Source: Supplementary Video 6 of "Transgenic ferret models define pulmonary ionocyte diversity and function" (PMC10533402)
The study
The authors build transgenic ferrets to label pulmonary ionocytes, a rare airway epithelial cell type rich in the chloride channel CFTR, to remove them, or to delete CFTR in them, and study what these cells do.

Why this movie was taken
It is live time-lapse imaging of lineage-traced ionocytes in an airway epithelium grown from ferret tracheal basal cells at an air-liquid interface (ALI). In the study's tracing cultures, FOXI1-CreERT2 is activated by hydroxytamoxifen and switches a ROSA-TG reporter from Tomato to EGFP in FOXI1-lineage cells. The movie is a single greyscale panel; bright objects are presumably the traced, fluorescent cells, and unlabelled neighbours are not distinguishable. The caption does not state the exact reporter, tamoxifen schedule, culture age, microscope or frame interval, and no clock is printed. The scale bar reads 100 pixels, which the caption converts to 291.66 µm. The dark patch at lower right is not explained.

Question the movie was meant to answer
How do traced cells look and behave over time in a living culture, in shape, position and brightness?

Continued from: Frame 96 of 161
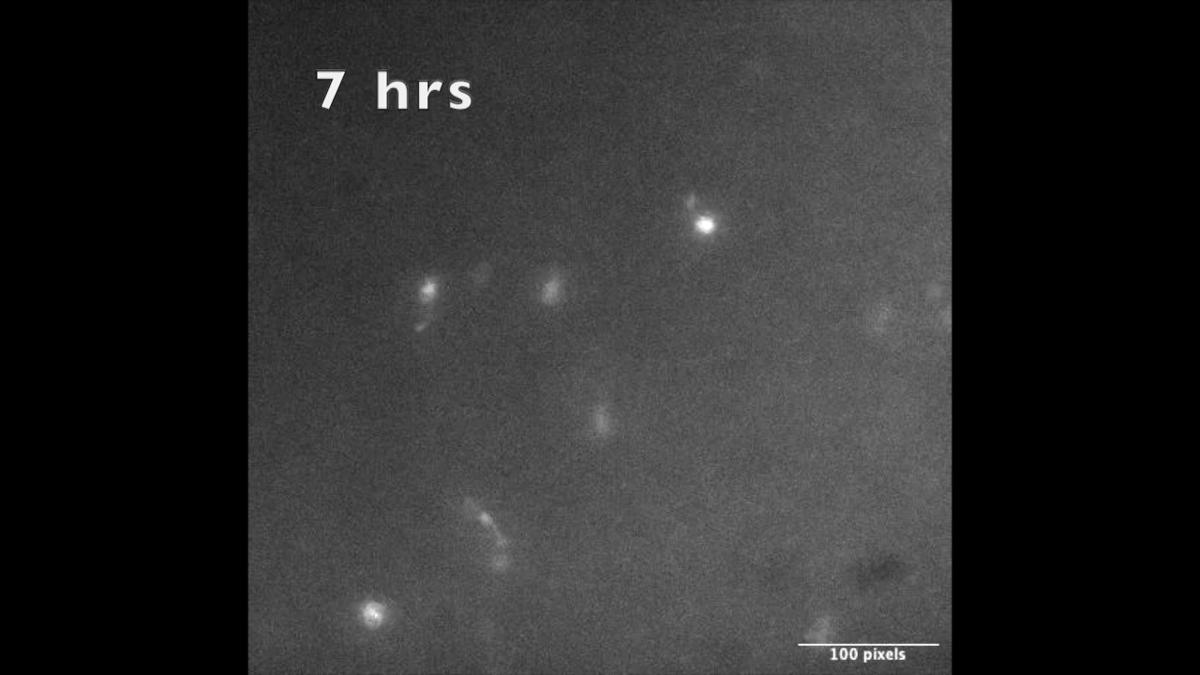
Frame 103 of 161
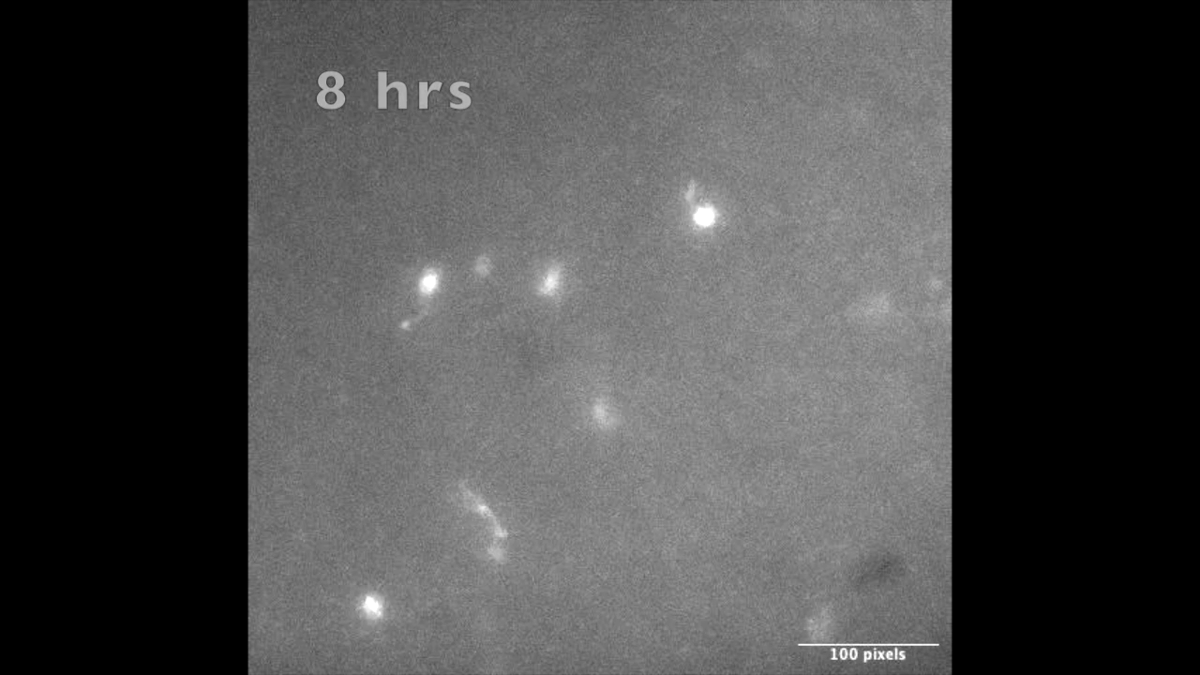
The upper-left traced cell is still extending its process, and a fragment breaking away now looks less likely. A thin, curved stalk runs from the cell's lower side to a small bulbous tip, which lies about 100 µm from the cell's centre by the caption's scale, up from about 80 µm. The tip swings sideways as it advances, as a steered, cytoskeleton-driven process probably would, though whether it is seeking a particular target is unknown. Over roughly half an hour this averages about 0.5 µm/min.

In the lower-left pair, the bead on the bridge brightens relative to the upper cell before the general display brightening, and the chain then looks more continuous. Material moving along a process, or part of it entering focus, could explain that. A faint cell beside the upper-left one brightens and becomes more compact, probably through focus or depth. The cell bodies share a shift of about 15 µm, without clear migration or division.

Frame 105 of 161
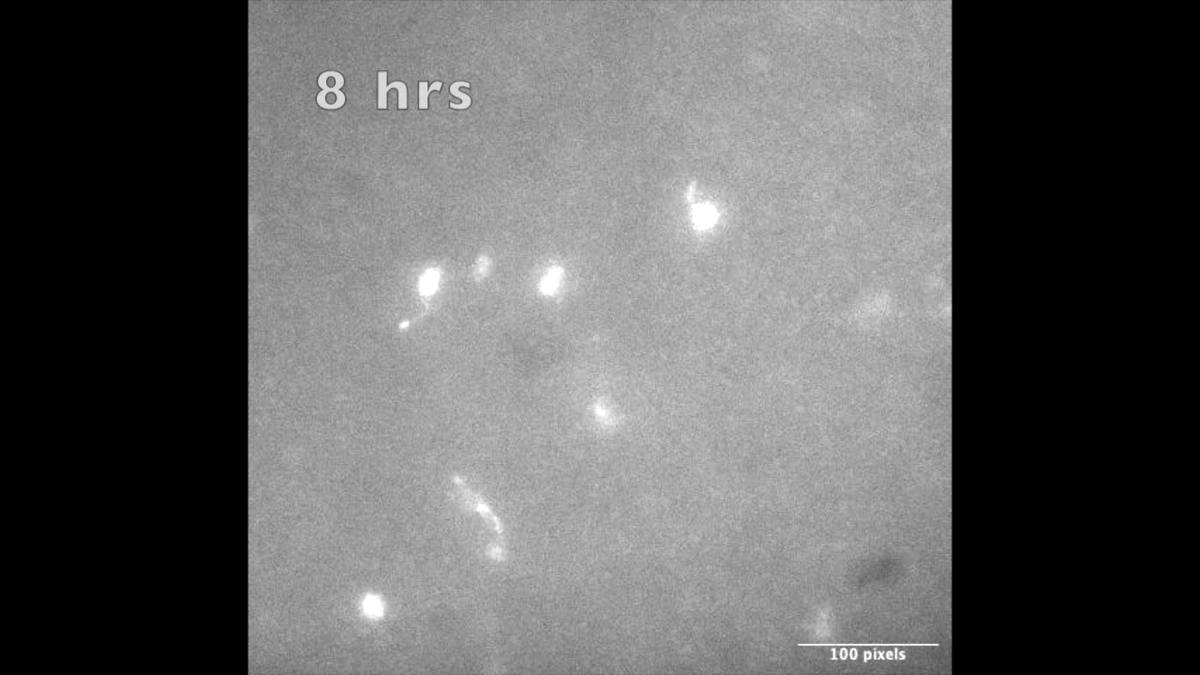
The lower-left chain of FOXI1-lineage signal is remodelling locally as the culture reaches 8 h. Its upper end now carries a distinct small spot where there was a diffuse taper. The lower bead becomes less distinct as signal spreads into a more even, curved thread toward the compact lower member. Other traced cells barely shift, so drift cannot explain this. Reporter-filled cytoplasm may be redistributing along a thin process while the upper cell extends or sharpens its tip, but a small tilt or change in depth could also do this. Whether this is one cell or two in contact remains unresolved.

The upper-left cell's process keeps its curve and its length, about 105 µm from cell centre to tip, so growth has not measurably continued. The picture seems held for part of the clock display, so this may be too short to show a true pause.

The shared brightening lifts the background too and does not show rising reporter expression. No cell migrates or divides.

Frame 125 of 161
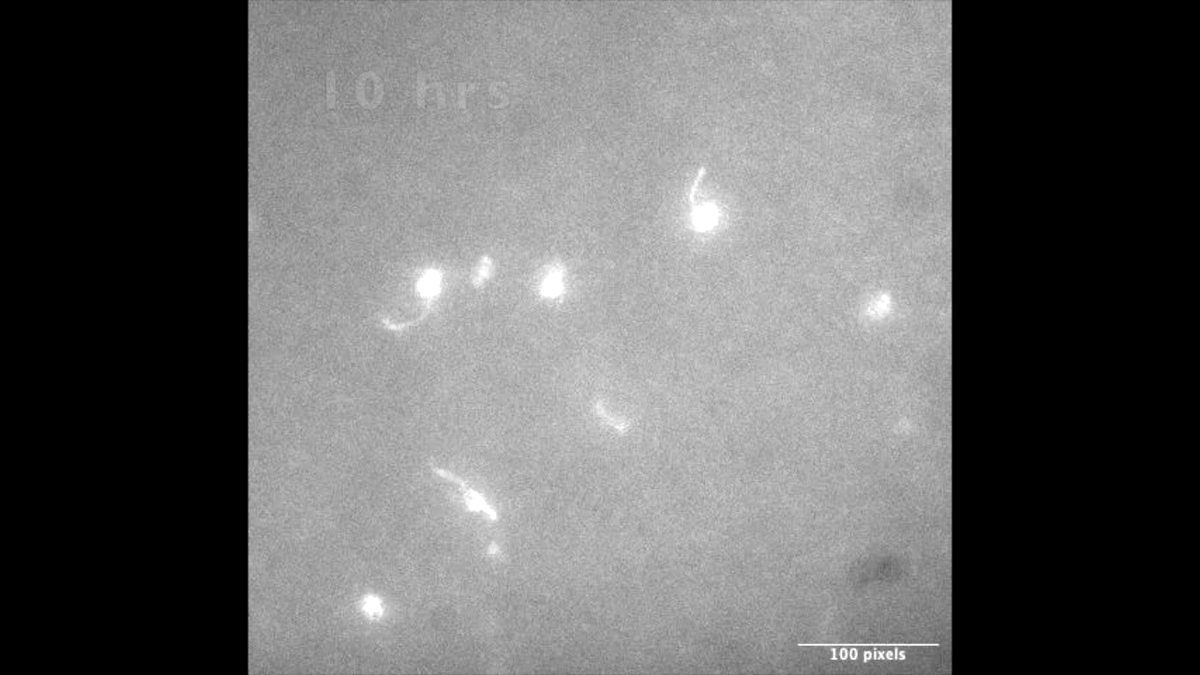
The FOXI1-lineage cells extend and withdraw thin processes while their bodies stay nearly fixed, so this is remodelling without migration. The lower-left chain shows it best: signal first gathers into a body with opposite processes, and a gap opens before the compact lower spot, weakening the case for a lasting connection. The upper process then grows out to about 140 µm from the body's centre, stays long to about 9 h, shortens to roughly 75 µm within about half an hour, and returns to about 120–130 µm by 10 h, thicker and more curved. Outgrowth at about 2 µm/min suits a cytoskeleton-driven process; a thin tip leaving focus could exaggerate the shortening.

The upper-left cell's process holds near 105 µm until the last image step, when its bulbous tip spreads into a curved, tapering end about 125 µm out, so growth seems episodic. The brightest cell's stub shortens slightly, then lengthens from about 9 h into a slender process reaching about 100 µm from its centre. This makes my earlier alternative, a dim neighbour, less likely.

A right-hand cell tightens and brightens while the central one thins and the lower-right smear fades; depth or focus could contribute to these. No division is apparent.

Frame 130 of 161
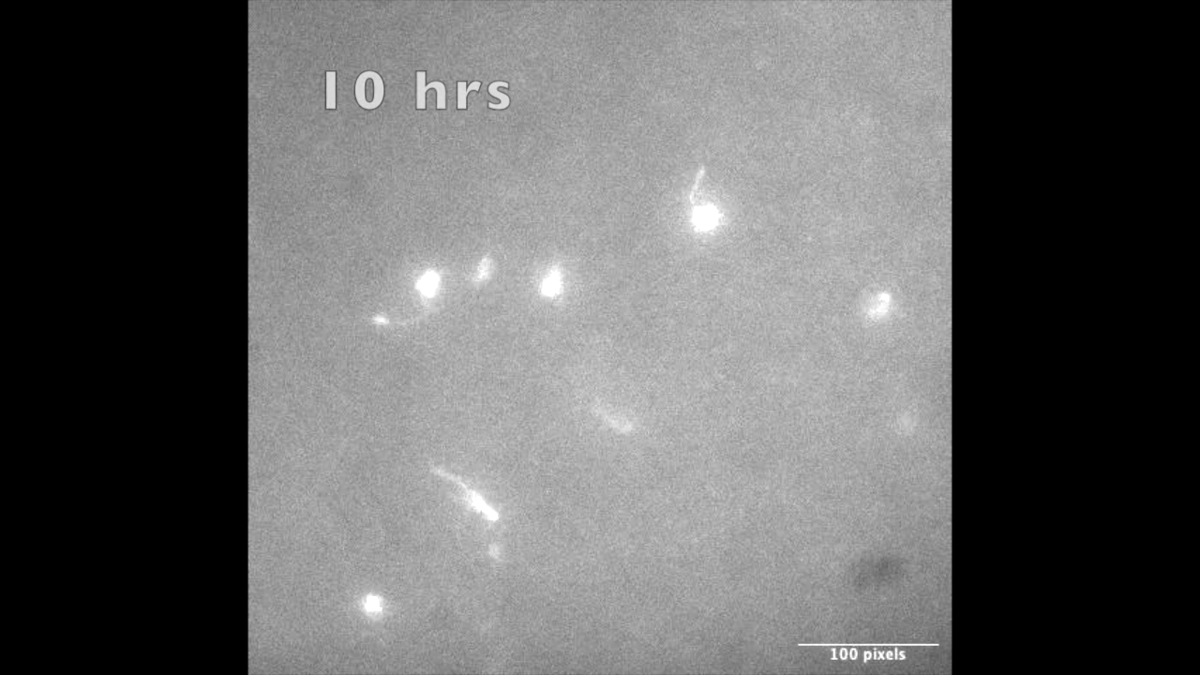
The upper-left FOXI1-lineage cell keeps remodelling the end of its process while its body stays put. The curved, tapered tip first gathers back into a small bulb, reaches outward in one step to about 145 µm from the cell's centre by the caption's scale, then draws back a little. Its outer end now lies at roughly 135–140 µm, against about 130 µm at the start. Reporter-filled cytoplasm probably collects in the tip and is drawn forward, so the earlier spreading was a passing shape rather than a settled form. The stalk to the cell fades to about half its earlier contrast, though the field dims only slightly, yet a faint line still joins tip and body; thinning, or a small change in depth, fits better than separation.

The brightest cell's process holds its length of about 100 µm, so the cells are not extending in step. In the lower-left chain, signal shifts from the swollen body toward its lower end, giving a more even bar, while the compact spot beyond stays separate and fades. The central cell also becomes more diffuse; a change in depth could explain that. No cell migrates or divides.

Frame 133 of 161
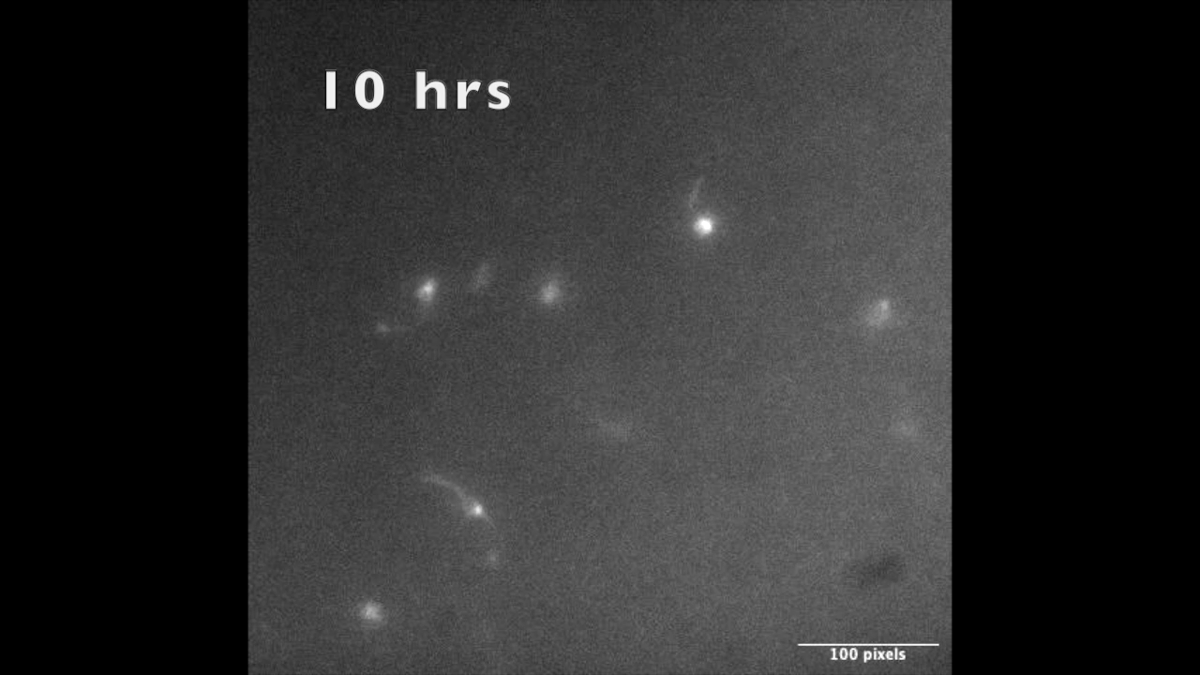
The lower-left FOXI1-lineage signal keeps reshaping, while the other cells mostly hold their form. Its bar-like bright part narrows to a compact spot, its lower arm thins to a taper, and its upper process curves more, ending perhaps 15–20 µm farther out. Cytoplasm that had spread toward the lower end is probably drawing back toward the body as that arm narrows, so the even bar looks transient. The whole field dims and the display saturates less, which could also expose a body the glare had hidden. A very faint thread may lead to the compact spot below, keeping a connection possible.

The upper-left cell's process holds at about 130–135 µm, and its stalk stays visible despite the dimming, so separation still looks unlikely. The brightest cell's process also holds near 100 µm, fitting episodic growth. The cells share a drift of about 15 µm while the dark patch stays fixed, and none migrates or divides.

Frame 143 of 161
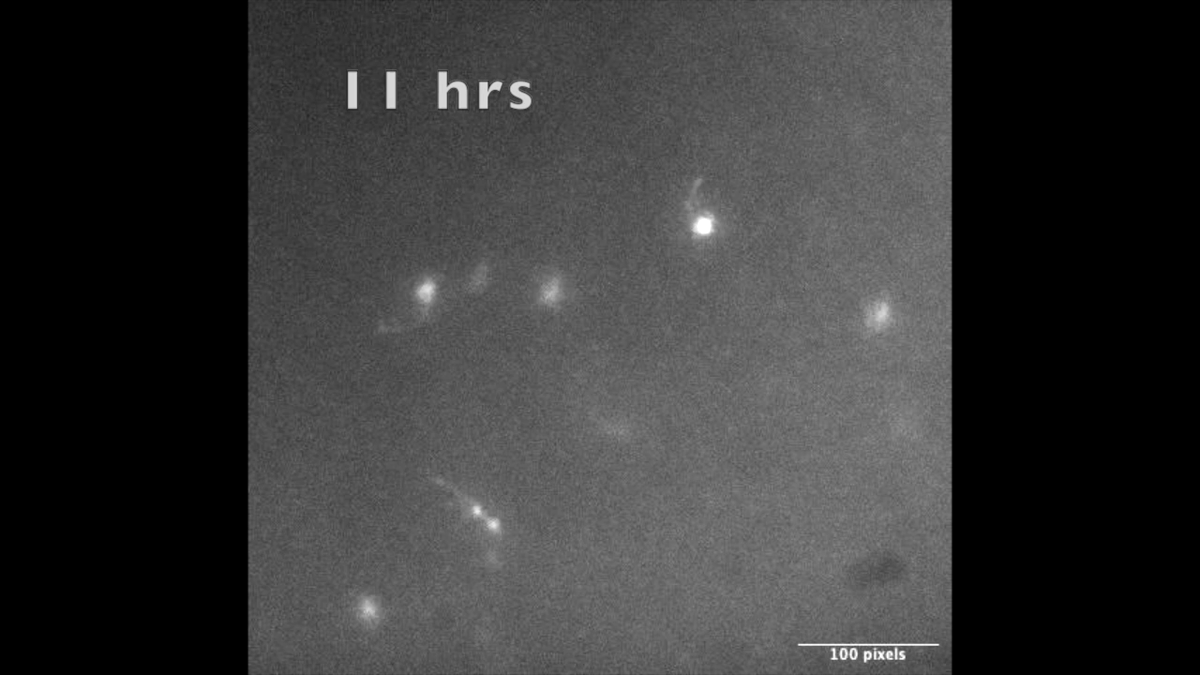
The lower-left FOXI1-lineage signal probably moves reporter-filled cytoplasm from its body into the lower arm, which refills and then gathers into a second compact swelling. The arm brightens into a continuous bar first; within about 20 minutes a bead sits about 45 µm from the original one and stays there, as bright or brighter, through 11 h. The first bead keeps its place and neither one rounds up or splits, so division is a poor fit, although a second cell or part coming into focus remains possible. My earlier reading that cytoplasm was drawing back to the body therefore described only a passing phase.

Meanwhile its upper process thins, straightens and shortens by roughly 25 µm, so lengthening there was again reversible; loss of its dim tip through focus could exaggerate this. The upper-left cell's process holds near 125–130 µm, its tip becoming less bulbous at the end, and the brightest cell's process also holds its length. No cell body clearly migrates, so remodelling stays local to each cell.

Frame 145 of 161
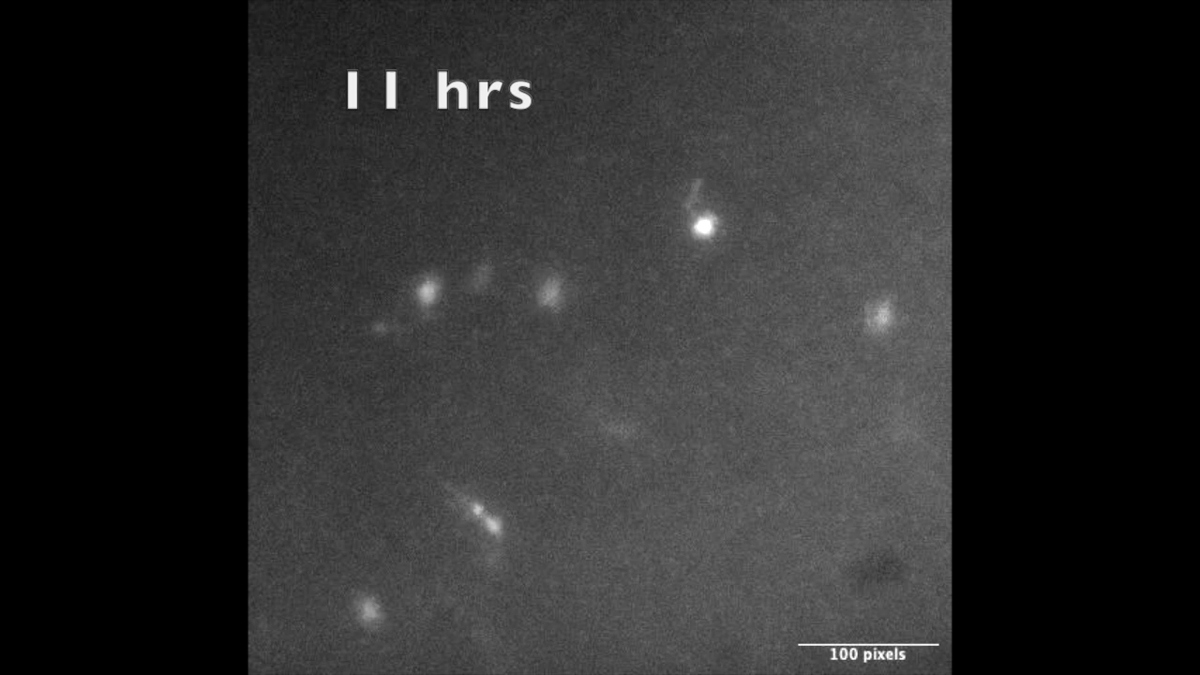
The upper-left FOXI1-lineage cell holds its process at about 125 µm from cell centre to tip over this single image step of about 8 min, while the tip changes shape. Faint signal spread along the outer stretch gathers into a small bulb, as it did once before. Reporter-filled cytoplasm may be collecting at the tip again. The whole field dims in the same step and several cells look softer, so a small focus shift could explain much of this. The stalk fades only in proportion to the rest of the picture, which is not evidence of thinning or separation.

In the lower-left signal, the two swellings keep their spacing at about 45–50 µm, which supports a lasting two-part arrangement rather than a passing bead. The lower one becomes longer and broader and carries slightly more signal than the upper, though their peaks are about equally bright, so a shift of cytoplasm that way is only tentative. The dim end of its upper process is lost, but retraction cannot be told from dimming. The brightest cell keeps its process, and no cell body moves or divides.

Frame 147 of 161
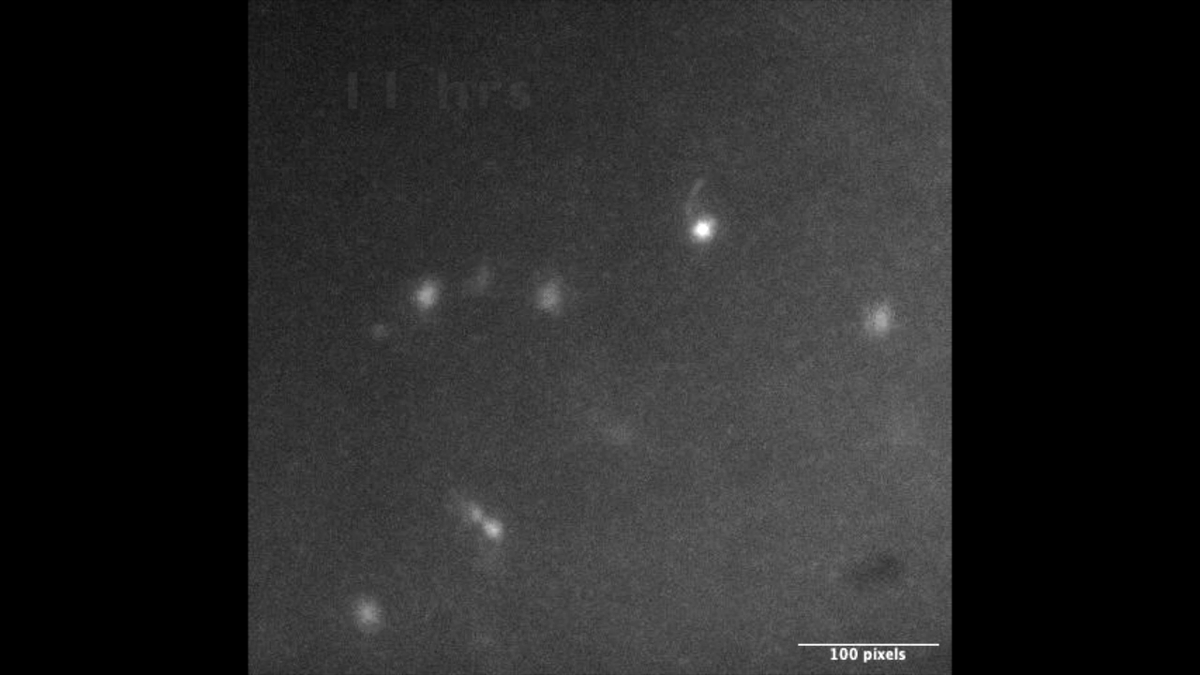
The FOXI1-lineage cells hold their processes while fine shapes change over a single image step of about 8 min. The upper-left cell's process stays near 125 µm from cell centre to tip, and its tip rounds into a small bulb as the short tail beside it disappears. This continues the gathering seen before, so a pause in growth with cytoplasm pooling at the tip is plausible.

The brightest cell's process keeps roughly its 100 µm length but looks thinner and more curved. Because it sharpens while the lower-left signal softens, uniform defocus is a poor explanation; slight tilt or independent bending could fit.

In the lower-left signal, the two swellings remain about 45–50 µm apart, but the upper one dims relative to the lower and its process becomes shorter, broader and more diffuse. Cytoplasm may still be shifting toward the lower swelling, or the upper part may be tilting out of focus. The bodies share a drift of about 7 µm, with no migration or division.

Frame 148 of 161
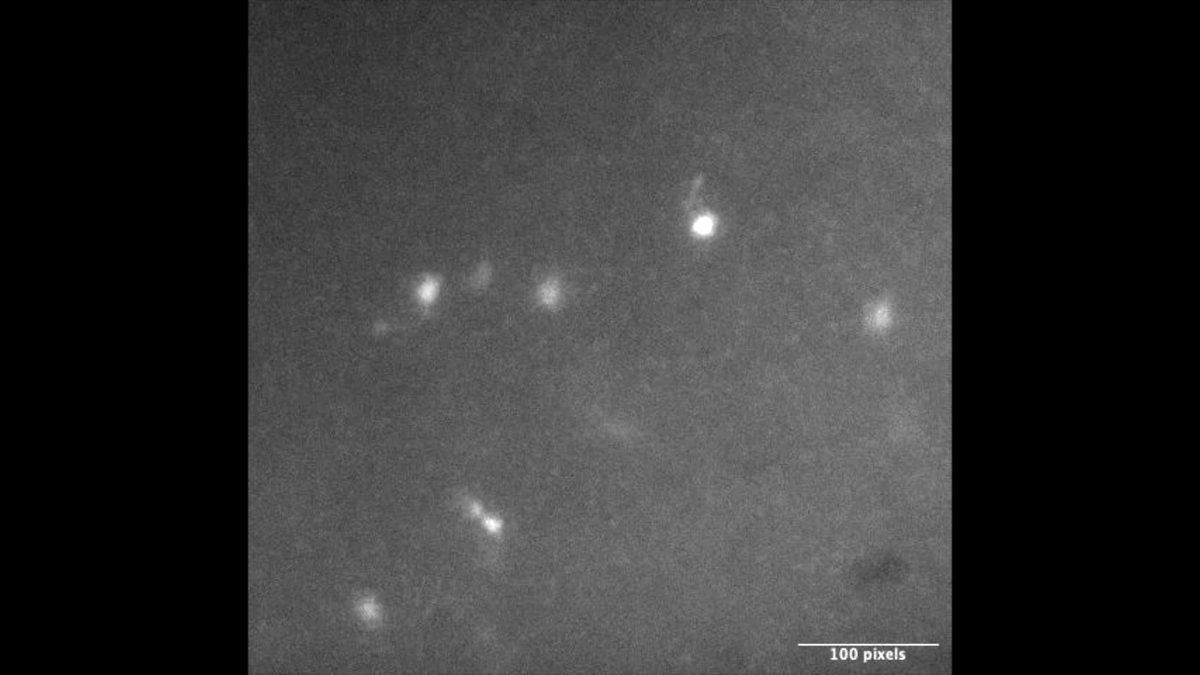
The FOXI1-lineage cells hold their bodies and processes over this single step, and the clearest change is at the end of the upper-left cell's process. Its tip stays about 125 µm from the cell's centre, so growth remains paused, but the small bulb loosens and a faint tail reappears on the side facing the cell. Reporter-filled cytoplasm may be spreading back along the stalk. However, the whole field brightens as the clock disappears, which could simply reveal a dim stretch that was there all along. The tip rounding I described last time was therefore transient or exaggerated by dimming, and the returning tail again argues against separation.

The brightest cell's process keeps its roughly 100 µm length, and the lower-left swellings keep their spacing of about 45–50 µm, with the lower one still brighter. The cells share a drift of about 8 µm while the dark patch barely moves, and none migrates or divides.

